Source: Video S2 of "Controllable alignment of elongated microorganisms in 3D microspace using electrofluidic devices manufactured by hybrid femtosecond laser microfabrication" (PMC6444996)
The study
The authors use a femtosecond laser and metal plating to build closed glass microchannels with metal electrodes inside, and use them to study how the swimming unicellular alga Euglena gracilis (strain Z, NIES-47) behaves in alternating current (AC) electric fields.

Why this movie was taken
It tests the simplest device, with one pair of flat electrodes facing each other on the floor of a straight channel 0.1 mm high. Live, unlabelled cells in their medium are seen by light microscopy at room temperature; there is no fluorescent marker. The black areas on the left and right are the electrodes; the bright strip between them is the gap, about 0.5 mm wide in the device design. When on, the field (20 Vp-p, 0.5 MHz) runs between the electrodes, i.e. left-right in the frame. It is off at the start (0 s), on from about 1 s, and off again from about 11 s. No clock or scale bar is visible in the first and last frames; the frame interval is not stated.

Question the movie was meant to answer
How do the cells' orientation and swimming compare before, during and after the field is applied?

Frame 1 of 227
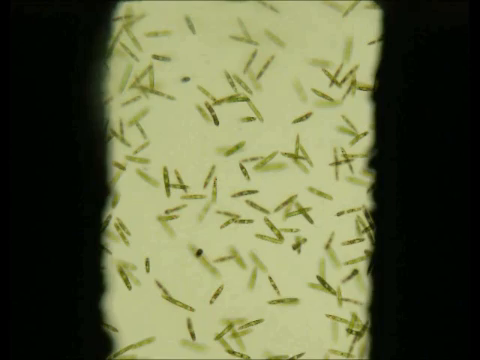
Each spindle-shaped body is a single *Euglena gracilis* cell, packed with green chloroplasts that supply its natural contrast; the pale spots inside some cells are probably paramylon, its storage carbohydrate. *Euglena* is known to swim by beating one emergent flagellum at its front end, rolling about its long axis as it goes and steering by light and gravity; the flagellum is not resolved here. Beneath its membrane, a pellicle of protein strips and microtubules holds the elongated form but also lets the cell round up or bend.

The experiment asks whether an AC field across the gap can override self-chosen headings. At 0.5 MHz the field reverses far too fast to pull a charged cell steadily one way, but it can polarise a long, conductive cell and, in principle, twist it toward the field line while the flagellum keeps pushing.

With the field still off, the population has no common heading: neighbouring cells lie across, along and oblique to the electrode-to-electrode axis, often crossing. Sharp and blurred cells show that they occupy different depths of the channel. Most are extended, as swimming cells usually are, while a few are short and dark, either rounded up or seen end-on. One still frame cannot show who is swimming, so orientation is the baseline.

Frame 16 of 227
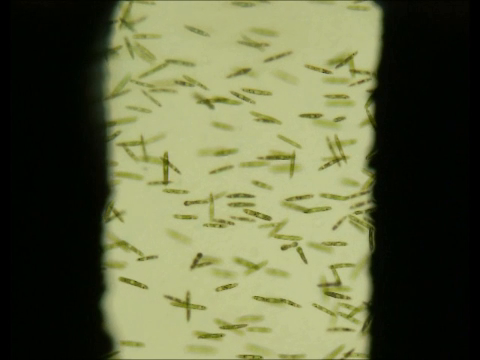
The field has come on early in this interval, because the population turns toward the electrode-to-electrode axis. Headings hardly change for the first four frames; from about frame 5 nearly every tilted cell rotates the shorter way, fastest at about 4° per frame near midway, and the share of clearly seen cells within 20° of the axis rises from about a third to about 80%. Defocused cells turn too, so the effect spans several depths. They largely pivot near where they were, with no common drift or gathering at one electrode. This fits a torque on an induced dipole better than flow or steering toward a stimulus: probably, ions in each cell polarise along its long axis and the field pulls that axis into line, whichever end leads.

Alignment is incomplete. Several cells still lie almost straight across the field, where such a torque is nearly zero, although one of these has kept swimming crosswise. Others near the electrodes remain oblique, perhaps because of contact or an uneven local field. Some of the short, dark bodies have lengthened, so they were probably upright cells tipping into the plane rather than rounded ones.

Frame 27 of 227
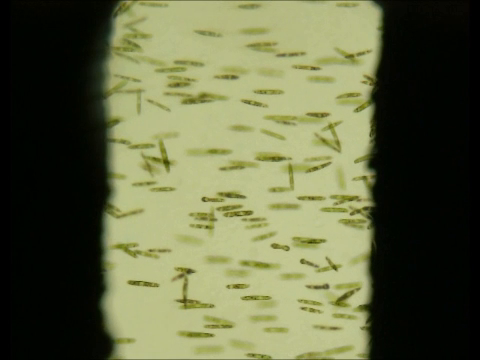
The field is now holding most of the population near its own axis. Cells that were tilted, including defocused ones, level out progressively, then advance about half a body length along that axis, some toward one electrode and others toward the opposite one. This fits a torque that sets the axis without choosing which end leads, with each cell's flagellum presumably still supplying thrust. A knob-ended cell, probably distorted by pellicle sliding (metaboly), also swings from steep to nearly aligned while hardly travelling, so turning does not require effective swimming.

A minority behaves differently. Several cells stay crosswise, and some keep moving that way. At least two, one defocused near an electrode, swing from oblique or nearly aligned to across the field. My earlier near-zero-torque explanation cannot cover these. Active flagellar turning is the likelier cause. Different polarisation is possible but less likely: in a dielectric model of an ellipsoidal blood cell, the preferred axis does change with field frequency, but only above 10 MHz, well above the 0.5 MHz used here (PMC6001685). Clusters at the electrode edges remain disordered.

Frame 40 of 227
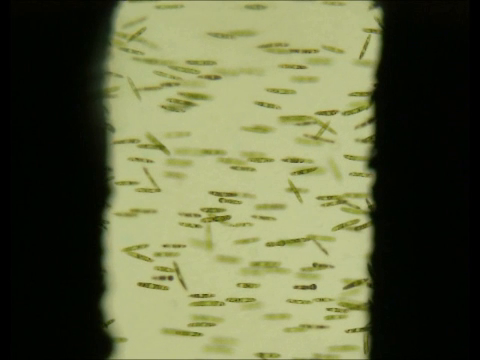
The field keeps most cells lined up as they swim, and now draws in several of the slow responders. Aligned cells advance by roughly half a body length, neighbours often heading in opposite directions, so their axis is constrained but propulsion and front-rear direction remain the cells' own. Several crosswise cells gradually tilt off perpendicular, and one near an electrode swings well toward the field axis. This supports the weak torque near perpendicular for these individuals: once a cell tips, the pull should strengthen.

The control is still not absolute. One nearly aligned cell near an electrode turns steep, while a defocused cell seems to tilt away from crosswise, return and pass through to the other side. A simple aligning torque would not produce such a reversal, so flagellar steering is probably competing with it. A defocused crosswise cell stays crosswise. Three knob-ended cells travel aligned, knob trailing, so a distorted pellicle does not abolish swimming.

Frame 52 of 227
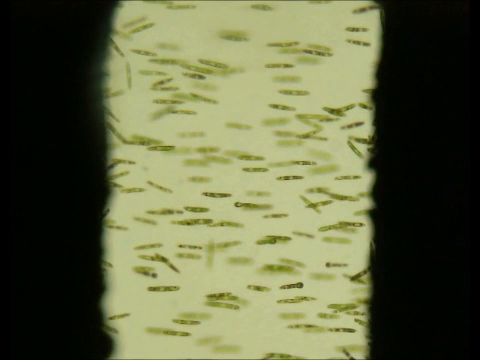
The field is still pulling most of the remaining stragglers into line. At least four oblique or steep cells, spread across the gap and including a defocused one, tilt closer to the field axis, one almost reaching it. Most telling is a steep cell beside an electrode: it turns slowly through perpendicular, then continues the same way and swings almost flat. That is what a dipole torque would do, vanishing at perpendicular and pulling hard once passed, though flagellar steering probably carried the cell over.

Aligned neighbours still advance in opposite directions, including several knob-ended cells with the knob trailing, so propulsion stays their own. The same defocused crosswise cell swims about half a body length without turning, suggesting that perpendicular can be a lasting heading for some cells. Two others, near opposite electrodes, turn away from the field axis, one to almost crosswise. Contact, uneven field there or active steering could each explain this.

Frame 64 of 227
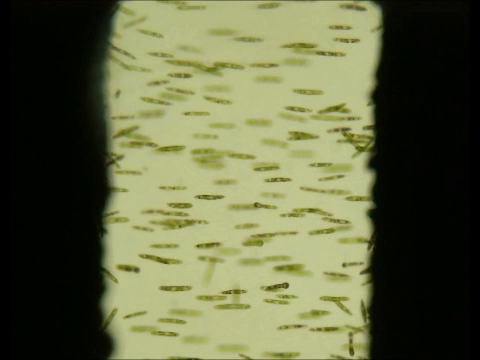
The field has brought most of the population in the gap close to its axis, and the remaining turns are mainly individual stragglers. A steep cell in one crossing pair tips progressively toward the axis, and another steep cell and a defocused oblique one become nearly level. Near an electrode, a cell close to perpendicular turns to a shallower angle. These gradual turns fit a continuing torque acting while the cells swim; knob-ended cells still go both ways, knobs trailing.

The exceptions persist. The long-standing crosswise cell again advances about half a body length but now tilts slightly off perpendicular, so that heading may be less stable than I suggested. Another defocused crosswise cell comes into view, probably from another depth or an upright pose.

Beside one electrode, two cells turn away from the axis, a knob-ended one to perpendicular, and a tangle remains steep. Aligned swimming may deliver cells to this edge, where contact, active steering or an uneven field could deflect them.

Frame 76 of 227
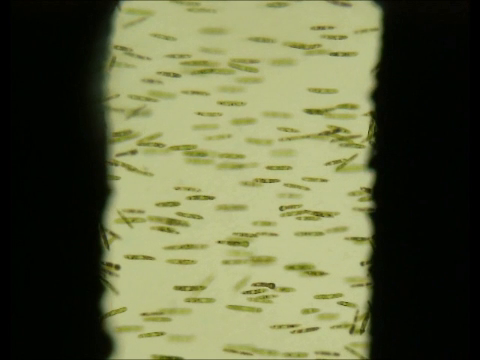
The field finally draws in both defocused crosswise cells in mid-gap, which tip steadily off perpendicular to clearly oblique poses. This weakens my frame 52 idea that perpendicular can be a lasting heading for them; more likely they sat where the dipole torque is weak, and small changes in flagellar steering or depth freed them.

Near one electrode, an oblique cell first steepens through perpendicular, then swings on in the same direction, passes level and ends slightly tilted again. The first half of that turn works against the aligning torque, so steering or contact with its neighbour probably drove it. The second half goes with the torque, but it covers most of a right angle in about five frames, several times faster than the common turn at switch-on, so steering or a partly upright pose probably contributed there too.

Aligned cells, including knob-ended ones with knobs trailing, still swim both ways. Edges remain the exception: the tangle there loosens and some members flatten, but others stay oblique, and a knob-ended cell swims nearly a body length crosswise along the electrode, perhaps guided by its edge or an uneven field.

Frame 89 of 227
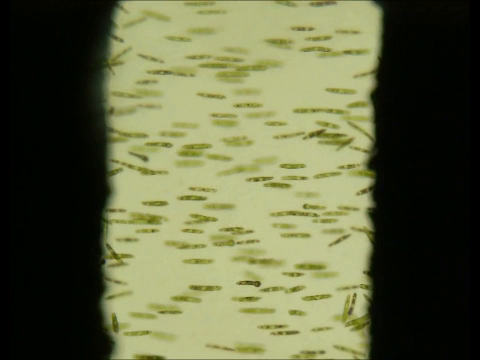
The field is maintaining alignment in mid-gap while the edges keep producing misaligned cells. The one formerly crosswise defocused cell that can be followed clearly flattens almost to the axis, and another defocused cell tilts from level to about midway early in the interval, then levels again, so the torque still acts at other depths. Aligned cells keep advancing both ways.

The clearest failure is beside an electrode: a nearly aligned cell reaches a steep one, swings progressively through perpendicular and ends side by side with it. Contact probably started that turn, and reduced torque near perpendicular may help hold the pair there. Contact cannot explain everything, because a cell moving inward from the same electrode turns from level to oblique with no neighbour evidently touching it; active flagellar steering is more likely.

Near the opposite electrode, a knob-ended cell rotates through the axis to tilt the other way, creeping knob-first. Knob-trailing travel is therefore common but not universal; whether this one is swimming or being displaced is unclear.

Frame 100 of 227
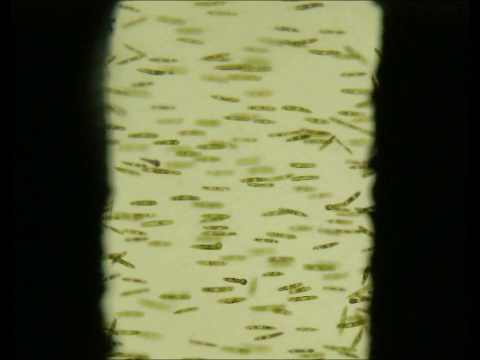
The field still holds most cells along its axis, and it now recaptures part of the pair stranded side by side near an electrode. One of these cells stays steep for most of the interval, then tips slowly and swings quickly almost level, while its neighbour remains steep. This supports the idea that the pair sat where torque is weak, and that a small push or steering movement released one member.

Alignment in mid-gap is less secure than my last note implied. A defocused cell turns from oblique through perpendicular and stays steep. It appears to lie at a different depth from the knob-ended cell it passes, so contact is unlikely; flagellar steering, or an upright cell tipping into view, is more plausible.

Near the same electrode, an inward-moving cell levels, then turns oblique as it meets an outward-moving knob-ended cell, probably through collision. In mid-gap, two end-to-end cells buckle into a shallow angle, perhaps as they push against each other.

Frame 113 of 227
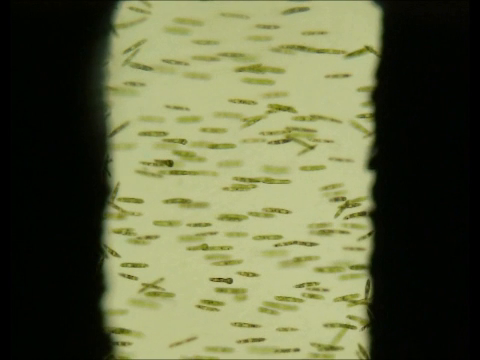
The field keeps acting as a restoring torque on cells knocked off its axis, and the strays show this best. The defocused mid-gap cell left steep last time tips clearly toward the axis, though its short final outline suggests it is also partly upright. Near the right electrode, the steep cell whose partner escaped earlier now leans away from perpendicular, slowly, as expected where torque is weak.

Near the opposite electrode, a crossing pair pivots together until both are almost perpendicular, then both swing out tilted the same way. Contact or flagellar steering probably drove the steepening, with the torque aiding the release. Recovery is not permanent: a steep cell by the right electrode levels beside a knob-ended one, but that crowded cluster later turns steep again.

Mid-gap cells keep swimming both ways. The knob-ended cell that crept knob-first now levels and advances further that way, while another travels knob-trailing. Sustained movement makes swimming likelier than displacement, so the knob may not always mark the rear.

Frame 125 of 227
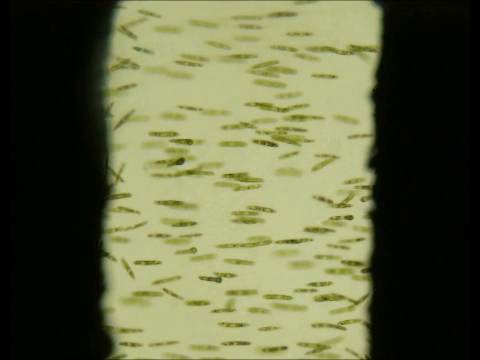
The field still sets the common axis, but individual cells keep leaving it, in three dimensions. Near the left electrode, an aligned cell shortens to a dark dot as it pitches up end-on, then lengthens again lying steeply across the field. This directly supports the earlier idea that such dots can be upright cells. Once upright it is already perpendicular, so the torque should be weak; flagellar steering probably drove the escape.

The defocused mid-gap cell alternates between steep and foreshortened, so I was wrong to say last time that it was being recaptured.

Restoring torque remains evident elsewhere: a mid-gap cell tilts briefly, then levels as it swims; the left crossing pair separates to shallower angles; and a knob-ended cell leaving the right electrode levels, knob trailing. Nearby, an inward-moving cell tilts to about midway, swings back, then overshoots to the opposite tilt. With negligible inertia at this scale, passive alignment should not overshoot, so active steering or contact probably contributes.

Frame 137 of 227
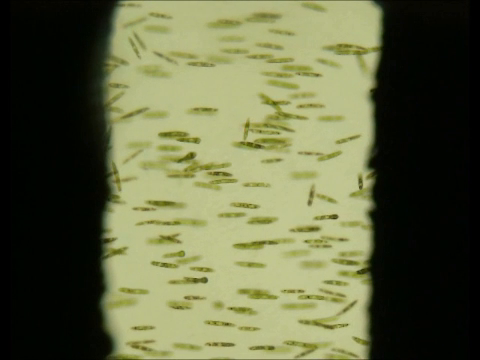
The field still holds most of the population near its axis, but several cells escape at almost the same time. Late in the interval, a mid-gap cell leaves a crowded group and swings to perpendicular. A cell swimming inward from the right electrode does the same, slightly overshooting, and another at that edge also turns upright across the gap. Contact may have started the mid-gap escape, but turning to perpendicular works against the dipole torque, so flagellar steering probably contributed. A weakening field could also release cells, but most neighbours stay level, so this is not yet evidence of switch-off.

The torque still works elsewhere: two tilted cells in the left half level early and stay level, while a crossing-pair member near the right electrode steepens, then recovers. Two aligned cells meet head to head and slide into a shallow X: confined to one axis but swimming opposite ways, cells will collide. The defocused mid-gap cell ends as a round dot, probably upright, where in-plane alignment cannot be judged.

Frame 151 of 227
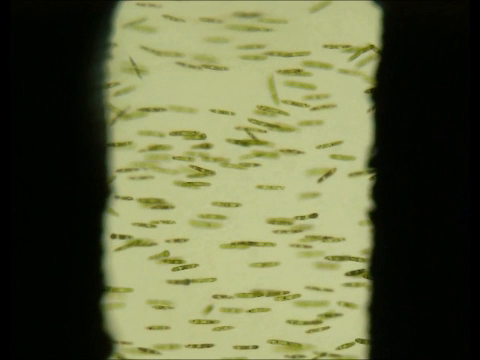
The field is still on and is recapturing the cells that escaped last time, which argues against the weakening field I had considered. The crosswise mid-gap cell tips steadily to an oblique pose among its neighbours, and the upright cell at the right electrode ends nearly level. The third escapee, which had come inward from that electrode, leans, returns to steep beside another cell, then swings to roughly midway. A pure aligning torque would not give that reversal; contact or flagellar steering probably opposed it before the dipole torque gained ground.

Recovery remains individual. In the side-by-side steep pair near the left electrode, one cell appears to level while its partner stays steep. A defocused cell in the upper mid-gap goes the other way, from oblique to almost perpendicular late on, probably by active steering. The low mid-gap dot alternately lengthens and shortens, so that cell is still pitching in three dimensions. Aligned cells keep advancing both ways, including a knob-ended cell travelling knob-trailing.

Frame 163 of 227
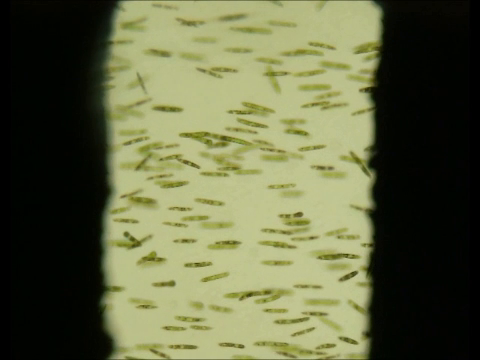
The aligning torque probably disappears within this interval. Most cells still lie near the field axis, but from about frame 155 cells well apart begin to tilt, and cells already tilted tend to keep or increase their tilt instead of losing it.

The former escapee near the right electrode did not simply recover, as I implied last time. From its midway pose it rotates in one sense through perpendicular to almost level on the far side, at a fairly steady 11° or so per frame. That is faster than the common turn at switch-on, and a dipole torque would have opposed the first half and helped the second, so flagellar steering probably drove the whole turn.

New departures come mostly near the edges. By the left electrode, a knob-ended cell stays level for most of the interval, then tilts abruptly against crowded neighbours, suggesting contact. Higher on that side, a cell steepens gradually to beyond midway, and at the right electrode another becomes steep. The crosswise mid-gap cell nevertheless tips farther toward the axis.

The defocused upper mid-gap cell remains near perpendicular while an aligned cell crosses its end without deflection, probably at another depth. The slender steep cell near the left electrode advances crosswise, so swimming persists without alignment.

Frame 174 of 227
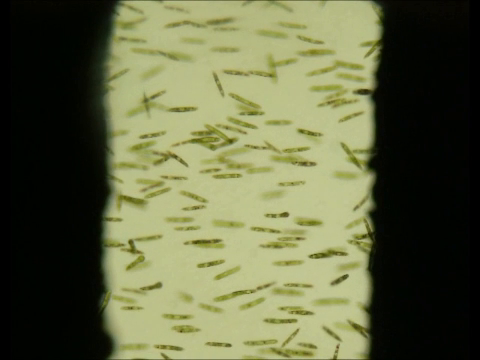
The population is now behaving as released cells. Cells well apart across the gap tilt away from the old field axis over the same interval, in both directions, and tilted cells on average keep or increase their tilt. The clearest is an upper mid-gap cell, initially only slightly oblique, which turns progressively until steep, in open space and away from its level neighbour, so contact can hardly drive the turn. Nearby cells and a knob-ended one also tilt moderately, and several at the right edge become steep. Loss of the torque explains this better than many independent collisions, and it agrees with the departures that began in the last interval; the switch itself is not seen.

Most cells nevertheless remain near the axis. Alignment arose as a quick common rotation, but its loss is gradual and individual. Without a torque, a swimming cell this large barely tumbles thermally, so it probably keeps its imposed heading until its flagellum steers it away or it hits a neighbour.

The knob-ended cell near the left electrode reaches perpendicular and stays steep for several frames, and the slender crosswise cell swims on with little turning.

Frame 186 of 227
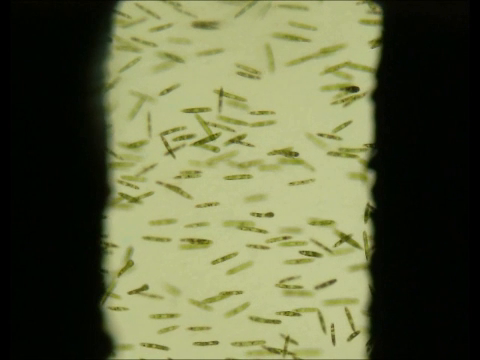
The population continues to lose its shared orientation, which strengthens the case for switch-off, and flagellar steering now probably sets each heading. The upper mid-gap cell turns fully perpendicular and stays there, several cells near the lower right electrode now lie steep, and one member of a nearby mid-gap pair progressively peels away from its neighbour.

Cells turn toward the old axis too. A steep cell near the right electrode levels smoothly. A mid-gap cell turns from level to perpendicular, shortens as if pitching, then swings back almost level in the last frames. Alone, these would resemble dipole recapture, but tilted cells as a group no longer lose their tilt, as they did under the field, so steering or contact is likelier. A weak residual field cannot be strictly excluded.

Most other cells still lie near the axis and advance both ways. A mid-gap knob-ended cell swims straight, knob trailing, and the slender crosswise cell also keeps its heading, so the loss of alignment occurs cell by cell.

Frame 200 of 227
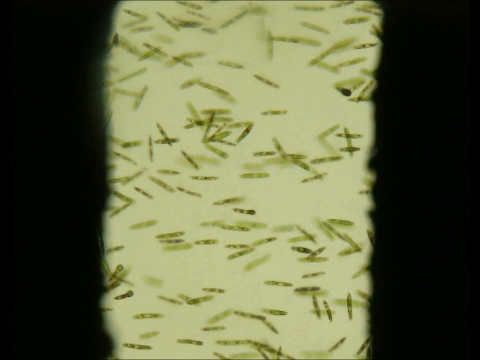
The population now behaves as it should without an aligning torque: cells turn past the old field axis and stay off it. The clearest case is a slim cell below a crossing pair in the left half of the gap. It starts tilted one way, swings through the axis without pausing and keeps turning until it lies about midway the other way. A dipole torque would have resisted that second half, so flagellar steering, perhaps begun by contact, probably drove it. One such overshoot also occurred with the field on; here, similar departures nearby, including a cell in a crowded group turning steep, support switch-off further.

Steep headings now persist while cells travel. The slender crosswise cell, a steep cell entering the mid-gap group and members of the steep trio near the lower right electrode each advance up to about a body length, without recapture.

Many cells in the lower mid-gap still lie near the axis, including the knob-trailing swimmer, so the imposed order is fading rather than erased.

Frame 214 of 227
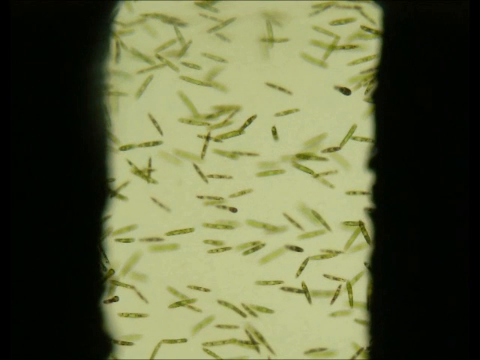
Self-steering is now loosening the order the field imposed, and cells that pass through perpendicular no longer snap level. Near the right electrode, a tilted cell rotates through perpendicular in the first half of the interval, then slows and remains oblique on the far side. With the field on, several cells making the same passage ended nearly flat, so this fits an absent dipole torque. Below it, one of the steep trio also crosses perpendicular, then holds that steep pose while its neighbours stay crosswise.

A mid-gap cell swims crosswise out of its group, then shortens abruptly, probably pitching upright, while another steepens as it moves away from a level neighbour. The slender crosswise cell still travels without turning, so swimming has survived exposure in these cells.

Many lower mid-gap cells, including the knob-trailing swimmer, remain near the old axis. That residual order probably reflects straight swimming between turns, although a weak residual field cannot be excluded.

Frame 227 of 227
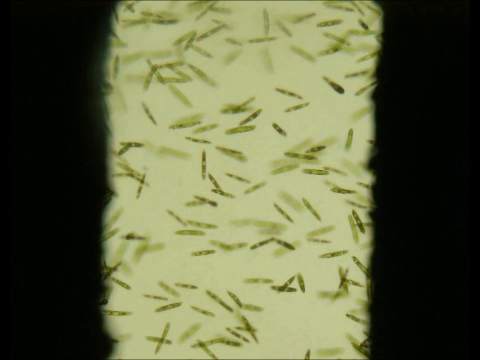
With the field evidently gone, flagellar steering is spreading headings while propulsion continues. The defocused right-electrode cell that had slowed at an oblique pose turns back smoothly through perpendicular and remains steep beside its neighbour. Above it, another oblique cell first levels, then foreshortens as if pitching upright and re-extends straight across the old field axis. Both outcomes are hard to sustain under a strong aligning torque, although contact may help the first.

A slim cell in the right half of the gap swings from level to midway and back, showing that return to the axis alone does not imply field capture; steering or helical swimming is more likely. A short, dark cell lengthens obliquely, probably tipping into the plane. A mid-gap cell advances more than half a body length crosswise while becoming perpendicular, and the knob-trailing swimmer still travels.

Overall, mixed headings became largely axial under the field, with opposite swimming directions retained, then loosened. About half of the clearly seen cells still lie within 20° of the axis, so recovery is incomplete; continued swimming argues against immediate, widespread loss of motility, but cannot exclude subtler damage.

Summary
*Euglena* cells supply their own thrust and steering by flagellum, while the AC field probably polarises each elongated body and twists it toward the field line. The switching moments are read from the cells, not seen. Before the field (frames 1–4), headings were mixed. From about frame 5, cells at several depths rotated together by the shorter turn, without drifting to either electrode; by frame 20 about 90% of clearly seen cells lay within 20° of the axis. Stragglers followed one by one, while aligned cells swam in opposite directions. Until about frame 155 the field held this order: individuals escaped through contact or probable active steering, and many were recaptured. Then tilted cells stopped returning (frames 155–174), about 150 frames after onset. That fits the stated 10 s of field at roughly 15 frames per second. By frame 227, roughly 5 s later on that estimate, headings had broadened, often to steep ones, while cells kept swimming. Alignment thus arose as a rapid common turn and faded gradually, cell by cell.

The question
The movie answers clearly for orientation and largely for swimming. Before the field, cells pointed in many directions (frame 1). During it, most lay along the electrode-to-electrode axis and swam both ways in similar numbers (frames 20–151), so the field constrained the axis without choosing which end leads. Afterwards, order loosened (frames 163–227) but was incomplete when the movie ended: about half the clearly seen cells were still within 20° of the axis, against about a quarter in the paper's field-free movie (Video S1). Median speed was about 4% of a body length per frame during and after exposure, the same as in the field-free movie if both were recorded at one rate. Too few frames precede switch-on to measure these same cells beforehand. The dipole torque and flagellar beating are not seen directly.

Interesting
Some cells left the axis during exposure, even in open mid-gap (frames 100, 125, 137). Flagellar steering may transiently beat the torque; moderately sure, because a few field-free cells in Video S1 turn at about 10° per frame, faster than the common turn at switch-on (about 4° per frame), though depth and contact confuse some cases. Test: compare swimming with immobilised cells across voltages, imaging flagella at high speed.

Alignment outlasted the field in many cells (frames 163–227). Straight swimming between turns probably preserves the imposed heading; fairly sure, because tilted cells then neither lost nor gained tilt on average, as in the field-free movie, although a weak residual field is not strictly excluded. Test: record voltage and track cells for longer, with unexposed controls. Decay should match their normal turning rate.

Knob-ended cells aligned and swam, usually knob-trailing, but one advanced knob-first (frames 89–113). Pellicle sliding could redistribute cell contents without stopping propulsion; shape and movement are fairly certain, the cause is not. A similar cell seems present in frame 1, so the field need not cause knobs. Test: image pellicle strips and flagella, counting knobs before and after exposure.

